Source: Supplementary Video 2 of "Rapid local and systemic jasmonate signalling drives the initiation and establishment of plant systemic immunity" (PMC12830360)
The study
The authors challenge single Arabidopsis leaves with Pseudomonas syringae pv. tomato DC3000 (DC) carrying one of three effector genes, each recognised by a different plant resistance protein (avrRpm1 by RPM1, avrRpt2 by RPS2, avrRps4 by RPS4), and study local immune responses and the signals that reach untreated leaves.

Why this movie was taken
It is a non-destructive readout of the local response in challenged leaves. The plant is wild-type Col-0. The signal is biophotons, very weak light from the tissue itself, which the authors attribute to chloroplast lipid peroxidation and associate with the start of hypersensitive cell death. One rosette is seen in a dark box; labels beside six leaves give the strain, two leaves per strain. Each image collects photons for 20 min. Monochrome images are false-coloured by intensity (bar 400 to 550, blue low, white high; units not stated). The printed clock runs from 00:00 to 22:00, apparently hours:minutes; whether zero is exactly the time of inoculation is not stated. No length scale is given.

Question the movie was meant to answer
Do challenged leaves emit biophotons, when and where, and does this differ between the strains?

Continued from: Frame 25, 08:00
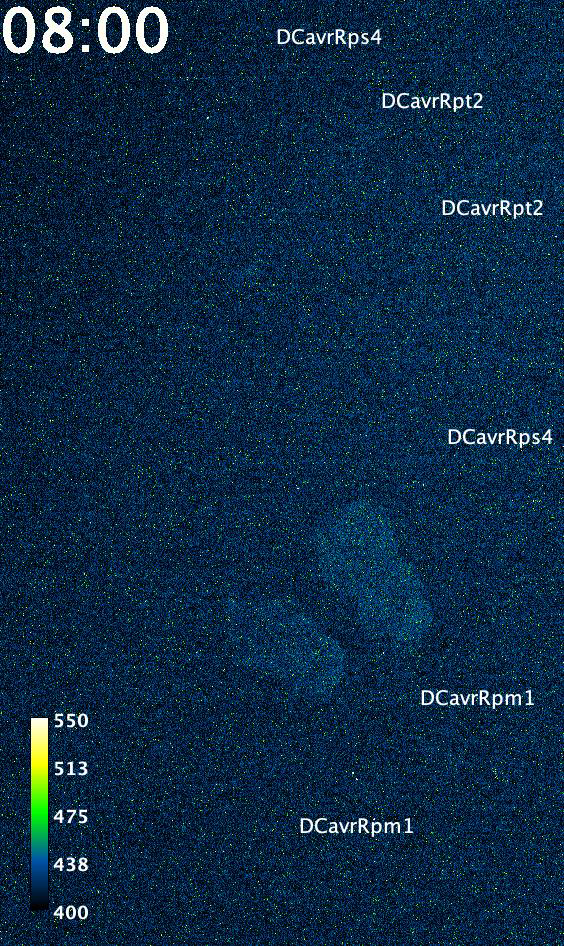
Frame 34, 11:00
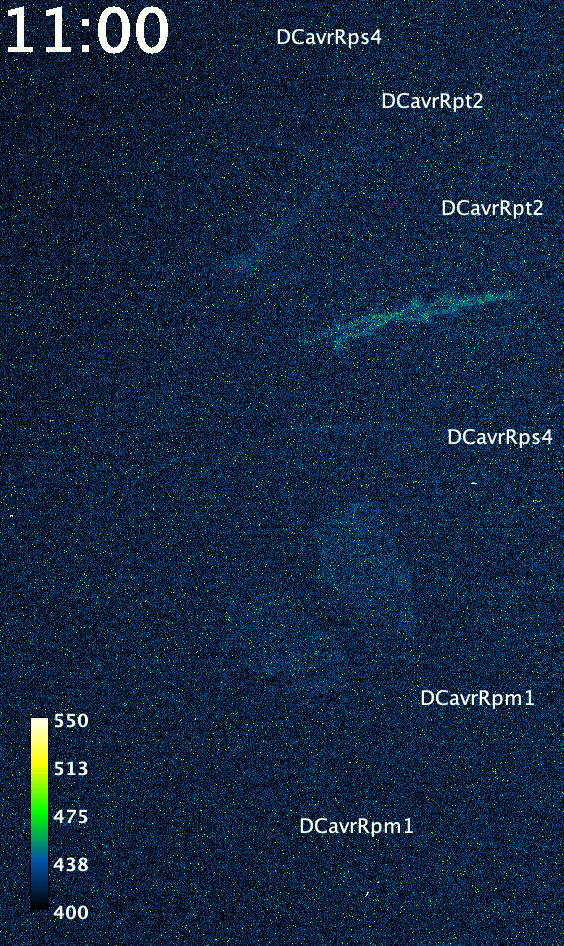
RPS2-driven oxidation has now become focal and bright in AvrRpt2 leaves, six to seven hours after the first AvrRpm1 bursts. The faint basal patch at 08:00 persisted and lengthened into a dim streak in the leaf that had glowed weakly earlier. In the other, weak spots at 08:40 became two separate patches by 09:20, brightened by 10:00, and had joined by 10:40, leaving a nearly continuous band at 11:00. Spread between separate starting sites resembles the AvrRpm1 leaves, but emission is weaker and rises more slowly.

Both streaks follow the long axis of the blades seen at 00:00, and the longer one runs most of the way to the original tip, so the light probably comes from tissue along the midrib rather than from blades seen edge-on. From other work, AvrRpt2 cleaves RIN4 and the fragments help activate RPS2 (PMC13378167), and AvrRpt2 tissue leaks ions only after about 8 h (PMC4699783), so a slower response fits.

AvrRpm1 tissue keeps fading, consistent with peroxide breakdown running down; the broader blade has shortened slightly more while the narrower has stopped. In the lower AvrRps4 leaf, a faint line confined to the blade along its midrib appeared around 09:20 to 09:40 and persists, so weak oxidation has probably started there too, without bursting.

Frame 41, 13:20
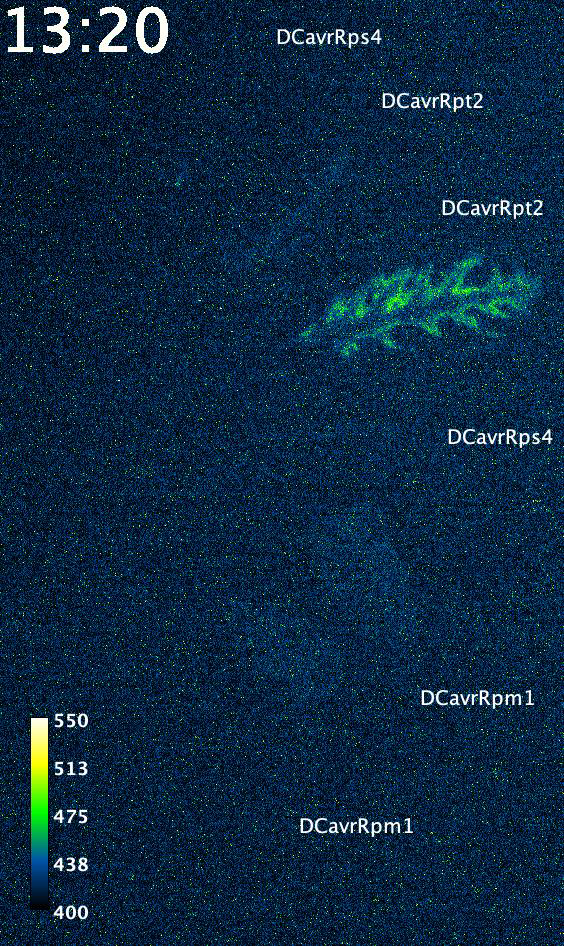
RPS2-driven oxidation is spreading from the midrib of one AvrRpt2 leaf into its blade. The midrib band sprouted side spurs by 11:40, which lengthened on both flanks into a herringbone resembling a side-vein pattern. By 13:20 emission had split into two spurred rows, with dimmer tissue along the midrib and dark pockets between spurs.

Cells near veins therefore probably peroxidise their lipids first, then mesophyll further out, with earlier tissue fading. The narrower AvrRpm1 leaf split similarly within about 20 to 40 minutes; here it took roughly two hours, so RPS2 brings cells to this stage less steeply. A vein-borne or cell-to-cell signal could set the order, as could bacterial distribution.

The other AvrRpt2 leaf stays weak, its basal end fading. The lower AvrRps4 leaf keeps its faint midrib line, which neither spreads nor brightens, and a tiny spot has appeared within the upper AvrRps4 blade by 13:20. RPS4-driven oxidation is thus probably present but not yet bursting. AvrRpm1 leaves keep fading.

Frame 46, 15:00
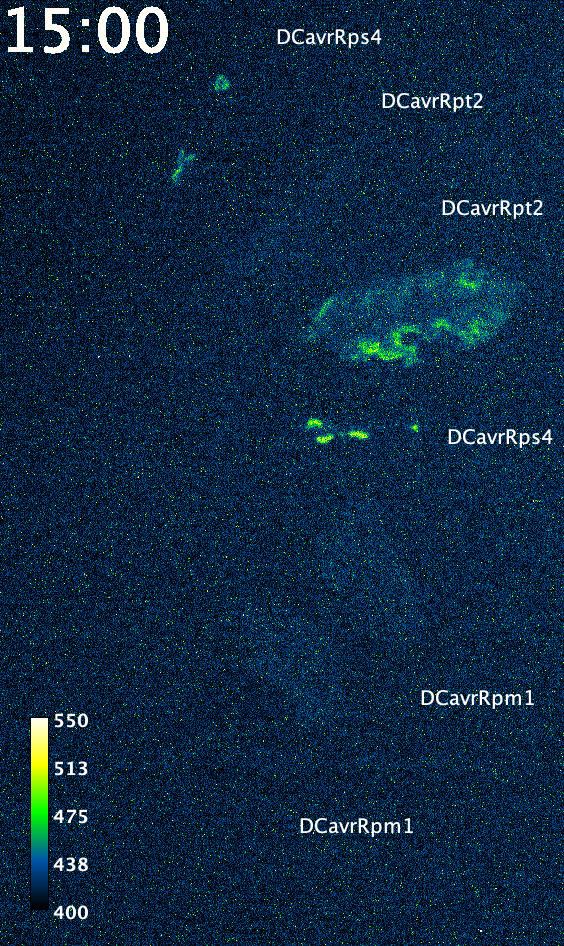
RPS4-driven bursting has probably now begun, as separate foci rather than a leaf-wide wave. In the lower AvrRps4 leaf, a faint spot at 14:20 became several by 14:40, close to the midrib that had glowed weakly for hours, and by 15:00 they matched or exceeded the AvrRpt2 emission. These cells fire late but rise steeply once committed. Two further foci lie within the upper AvrRps4 blade as outlined at 00:00 and appeared more gradually: one was barely detectable at 13:20 and now forks; the other arose at 14:20 and now looks ring-like, consistent with outward spread. Slower EDS1 and helper-receptor signalling, or few cells receiving enough effector, could explain the delay and patchiness. In other work, AvrRps4 in DC3000 gives no clear hypersensitive death in Col-0 (PMC4637416), and DC3000 without these effectors also causes ion leakage by 24 h (PMC4699783). Damage from DC3000 itself is therefore not excluded, as no effector-free strain is shown.

In the brighter AvrRpt2 leaf, RPS2-driven rows have moved toward both margins, leaving dim tail glow. One flank is nearly spent; loops are filling near the base of the other, resembling AvrRpm1 leaves. Its far end has already drawn in by about a tenth while the fronts still burn. The second AvrRpt2 leaf and AvrRpm1 leaves remain faint.

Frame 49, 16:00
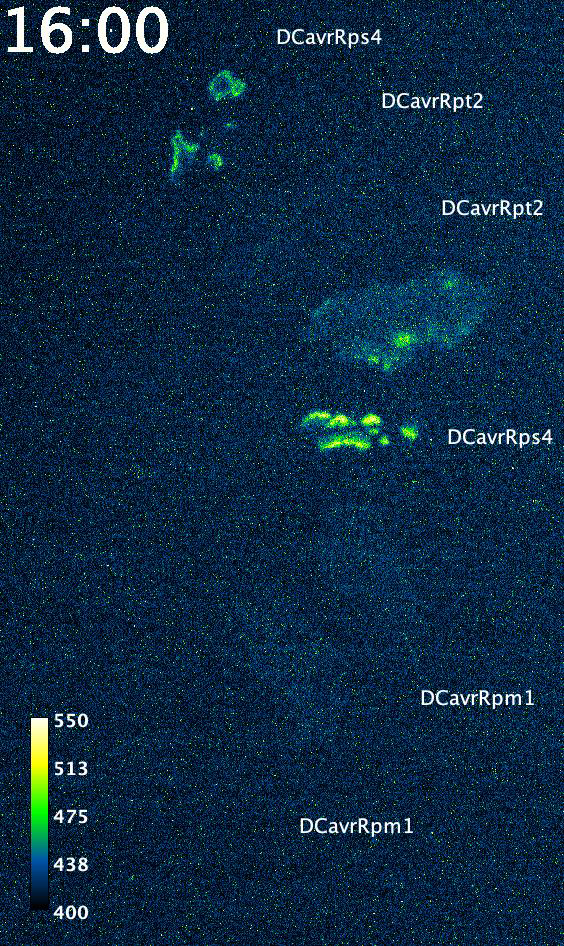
RPS4-driven oxidation is now spreading outward from several late-starting foci. In the upper AvrRps4 leaf, the small ring has roughly doubled in width around a dim centre, the fork has lengthened, and a spot first seen at 15:20 has become a hook. This is the pattern expected if cells fire briefly and then recruit or precede their neighbours; relay fits well, though a local gradient of bacteria could produce it too.

In the lower AvrRps4 leaf, foci have enlarged and joined into two bright rows on either side of the midrib that have moved slightly apart, with new spots toward one end. It now outshines the AvrRpt2 tissue. This qualifies my contrast between foci and a wave: the start was patchy, but peroxidation then spreads.

RPS2-driven bursting is nearly over in the brighter AvrRpt2 leaf. Its last loop filled in by 15:40, leaving small bright patches amid tail glow, and the leaf's far end has drawn in further, consistent with turgor loss as in AvrRpm1 leaves. AvrRpm1 leaves are barely detectable.

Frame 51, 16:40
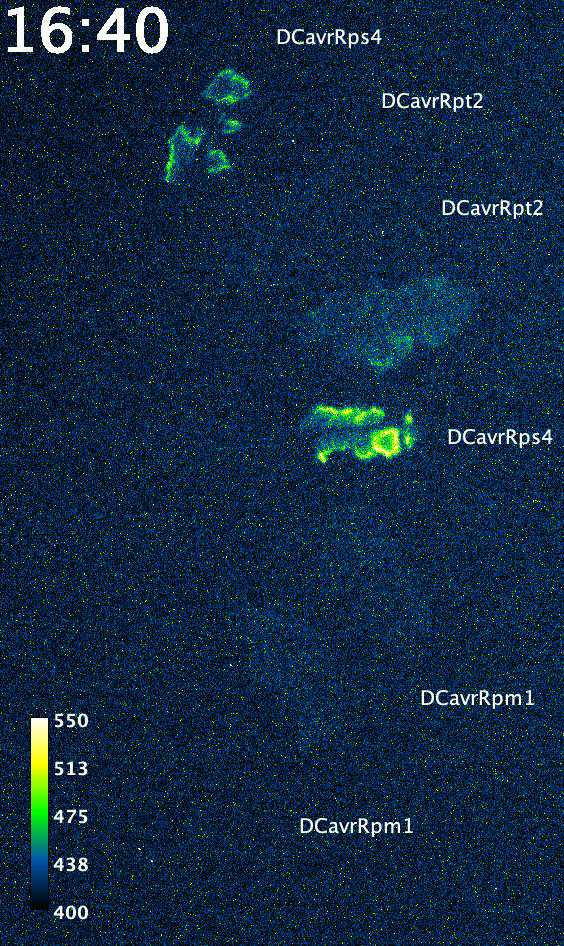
RPS4-driven oxidation is now expanding in both AvrRps4 leaves, and in the lower leaf one patch has fired especially fast. Tissue between the lower row and the distal spot was dark at 15:40 and held only a small spot at 16:00, yet that spot had grown by 16:20 into a solid patch, the brightest emission in the leaf. By 16:40 its centre had dimmed, leaving a slightly larger ring. These cells probably crossed threshold nearly together, perhaps from a heavier local bacterial dose or shared priming; a fast front blurred within one 20 min exposure would look the same. The flanking rows moved further apart, leaving tail glow beside a dark, probably midrib, line.

In the upper AvrRps4 leaf, the ring widened and thinned, the fork's outer arm advanced, and a faint spot brightened and began to open. Repeated hollowing of separate foci strengthens the case for brief firing with outward spread, though it does not settle relay versus dose gradient.

RPS2-driven bursting is essentially over: the last bright patch has nearly sunk into tail glow, and the far end has drawn in further.

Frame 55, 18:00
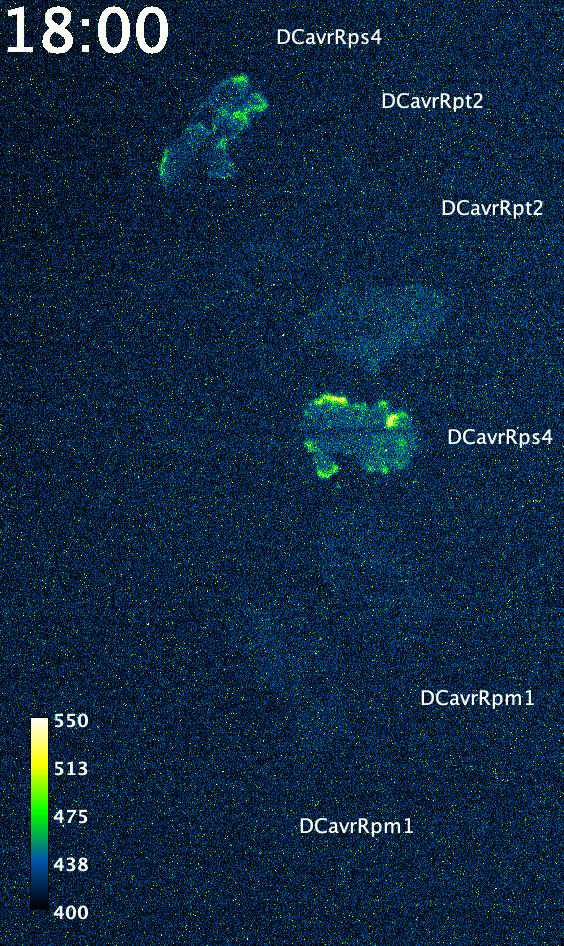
RPS4-driven oxidation has swept most of the lower AvrRps4 leaf and is joining separate foci in the upper one. In the lower leaf, the ring expanded and met the distal spots by 17:00. Its front then ran to the blade's end, leaving tail glow. By 18:00 strong emission survives mainly in edge segments and one distal patch, while a marginal notch remains dark. As in AvrRpm1 leaves, edge cells are the last to burst.

In the upper leaf, the ring and its neighbouring focus met by 17:40, and their shared boundary is still bright. Tail glow now fills one elongated outline inside the blade's original outline, so these foci lie in a single leaf. Spent centres never relit, probably because substrate is depleted or cells are dying.

RPS4 tissue starts to burst about 12 h after RPM1 tissue. Each AvrRps4 patch fires for 60 to 80 min, only slightly longer than in AvrRpm1 leaves, but more than two hours of strong emission have already passed in each blade, whereas each AvrRpm1 blade stayed above half its peak for only one to two hours. Receptor route, effector delivery or dose therefore probably affects spread or synchrony as well as delay. The AvrRpt2 leaf's last patch has faded and its far end has contracted again.

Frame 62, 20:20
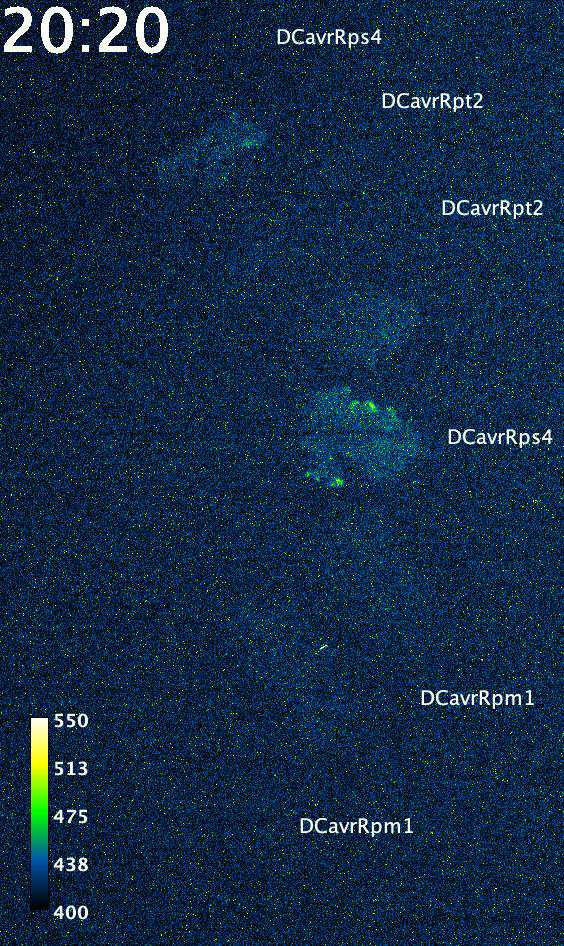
RPS4-driven oxidation is now ending in both AvrRps4 leaves. In the upper leaf, the last bright segments, including the boundary where foci met, dimmed sharply between 18:40 and 19:20, leaving tail glow and one weak patch. The far end of this glowing tissue held its place until bursting peaked near 17:20, began to draw in between 18:00 and 18:40 while edge segments still burned, then moved faster as bursting ended. That order suggests that peroxidation precedes turgor loss and collapse, probably as membranes fail, although leaf movement could contribute.

In the lower leaf, the distal patch and the brightest edge segment have burned out, while small neighbouring margin spots fire late. Both glowing flanks now extend slightly further outward, so the front has probably crept into the last edge cells; flattening of the blade is possible. This leaf has not clearly contracted.

The brighter AvrRpt2 leaf has dimmed and shortened further, to less than half its earlier glowing length. AvrRpm1 tissue stays barely detectable; the sharp streak beside it is probably a cosmic-ray hit, not relighting.

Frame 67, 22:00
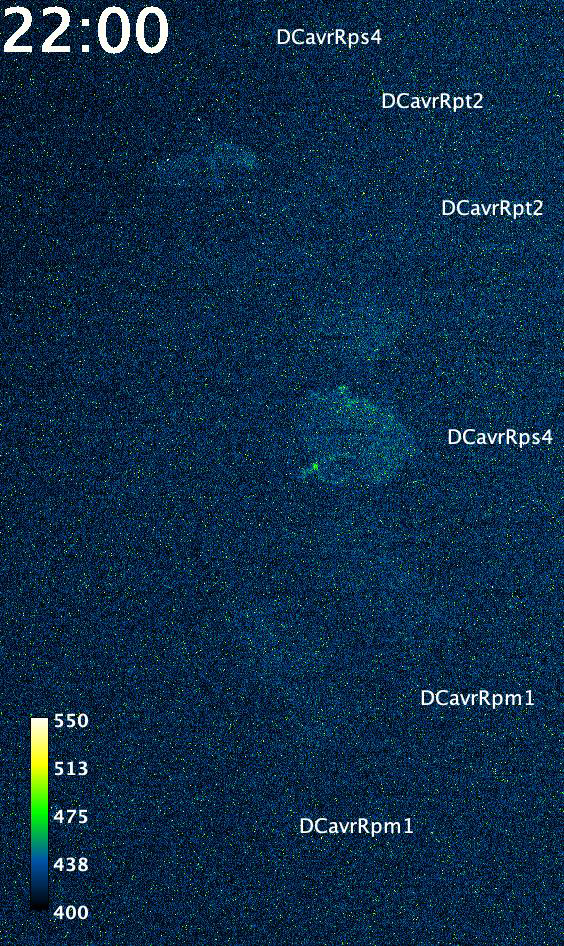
RPS4-driven oxidation is down to its last edge cells in the lower AvrRps4 leaf. Along one margin, the brightest spots faded by 21:00, while a small spot nearer the probable leaf base persisted. On the other, the outermost spots dimmed and a short oblique line lit by 21:40, mostly fading by 22:00. A faint arc now outlines the dark notch. Late cells may be firing around it, or the margin may be curling over it.

The upper AvrRps4 leaf has lost its last weak patch and narrowed to a thin arch of tail glow, extending the sequence of burst, then collapse. The lower leaf has barely contracted, perhaps because it finished later. AvrRpt2 glow keeps shrinking; AvrRpm1 tissue is barely detectable.

Over the movie, all three challenges brought leaves to strong photon-producing oxidation, AvrRpm1 near 2 h, AvrRpt2 near 9 h and AvrRps4 near 14 h by this clock, with much weaker glow earlier in one AvrRpt2 leaf, one AvrRpm1 leaf and one AvrRps4 midrib. Bursts spread in all three, but AvrRpm1 leaves were swept about twice as fast, and AvrRpt2 bursts were dimmer and longer. Two leaves per strain cannot separate receptor timing from effector delivery or dose.

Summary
Each resistance protein detects one bacterial effector inside the leaf cell. From other work, calcium and oxidative signalling then lead towards hypersensitive death, and peroxidising chloroplast lipids emit light. The rosette-wide glow at 00:00, gone by 00:20, was probably delayed chlorophyll luminescence.

A very weak glow began in one AvrRpt2 and one AvrRpm1 blade around 01:20. RPM1-driven bursting appeared around 02:00, swept both AvrRpm1 leaves as narrow branching fronts by 03:20, and was down to a few edge cells at 05:40. RPS2-driven emission became focal around 08:00 to 09:20, rose slowly, spread from one leaf's midrib towards its margins by 15:00, and was nearly over by 16:40. One AvrRps4 midrib glowed faintly from about 09:30; bursting began as separate foci around 13:20 to 14:40. These expanded, hollowed into rings and merged, leaving a few edge cells by 22:00.

Patches burst and then kept a slowly fading glow, probably from peroxide breakdown. Each AvrRpm1 leaf stayed above half its peak for only one to two hours; the brighter AvrRpt2 leaf and the AvrRps4 leaves took three to four. Several glowing blades contracted, consistent with turgor loss. Unlabelled leaves showed no clear emission after 00:20.

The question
Yes, challenged leaves emit biophotons, and timing differs by strain. Bursting came first with AvrRpm1 (02:00–02:20), next with AvrRpt2 (about 09:00, clear by 11:00) and last with AvrRps4 (clear by 14:40–15:00). This matches the order of ion leakage reported in Col-0 (PMC4699783). Emission stays in challenged blades, starting in patches or along the midrib and usually ending at edges (03:20, 05:40, 15:00, 22:00). AvrRpm1 leaves were also swept about twice as fast.

The movie answers when and where clearly for AvrRpm1, but less so for the others. One AvrRpt2 leaf never burst strongly, although it glowed weakly from 01:20. The upper AvrRps4 foci lie within that leaf's 00:00 outline. With two leaves per strain, no effector-free control and an uncertain time zero, it cannot show whether receptor, effector delivery or dose sets the delay, or prove cell death. This matters most for AvrRps4, reported to give no clear hypersensitive death in Col-0 with DC3000 (PMC4637416).

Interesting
1. Bright fronts moved into dark tissue, closed inward on unfired islands (03:20–03:40) and expanded as rings (15:00–16:40). This could be a cell-to-cell relay. I am confident of the pattern and moderately confident of a relay; a dose gradient could mimic it. Inducible effector expression in small leaf sectors would test whether fronts cross into cells without effector.

2. Margin cells often fired last, for example at 05:40 and 22:00, while the midrib region led in the brighter AvrRpt2 and lower AvrRps4 leaves. Edge cells may receive fewer bacteria or less vein-borne signal, or be less primed. I am confident of the order but not its cause. Mapping tagged bacteria alongside emission and calcium reporters would help.

3. Blades began to contract while their last edges still burned: AvrRpm1 by 03:40, AvrRpt2 by about 14:20, and the upper AvrRps4 leaf between 18:00 and 18:40, after holding its extent to its peak. Peroxidation may therefore precede membrane failure and collapse. Confidence is moderate, because leaf movement could contribute and the lower AvrRps4 leaf barely contracted by 22:00. Simultaneous infrared shape imaging and ion-leakage or viability-dye assays would test this.

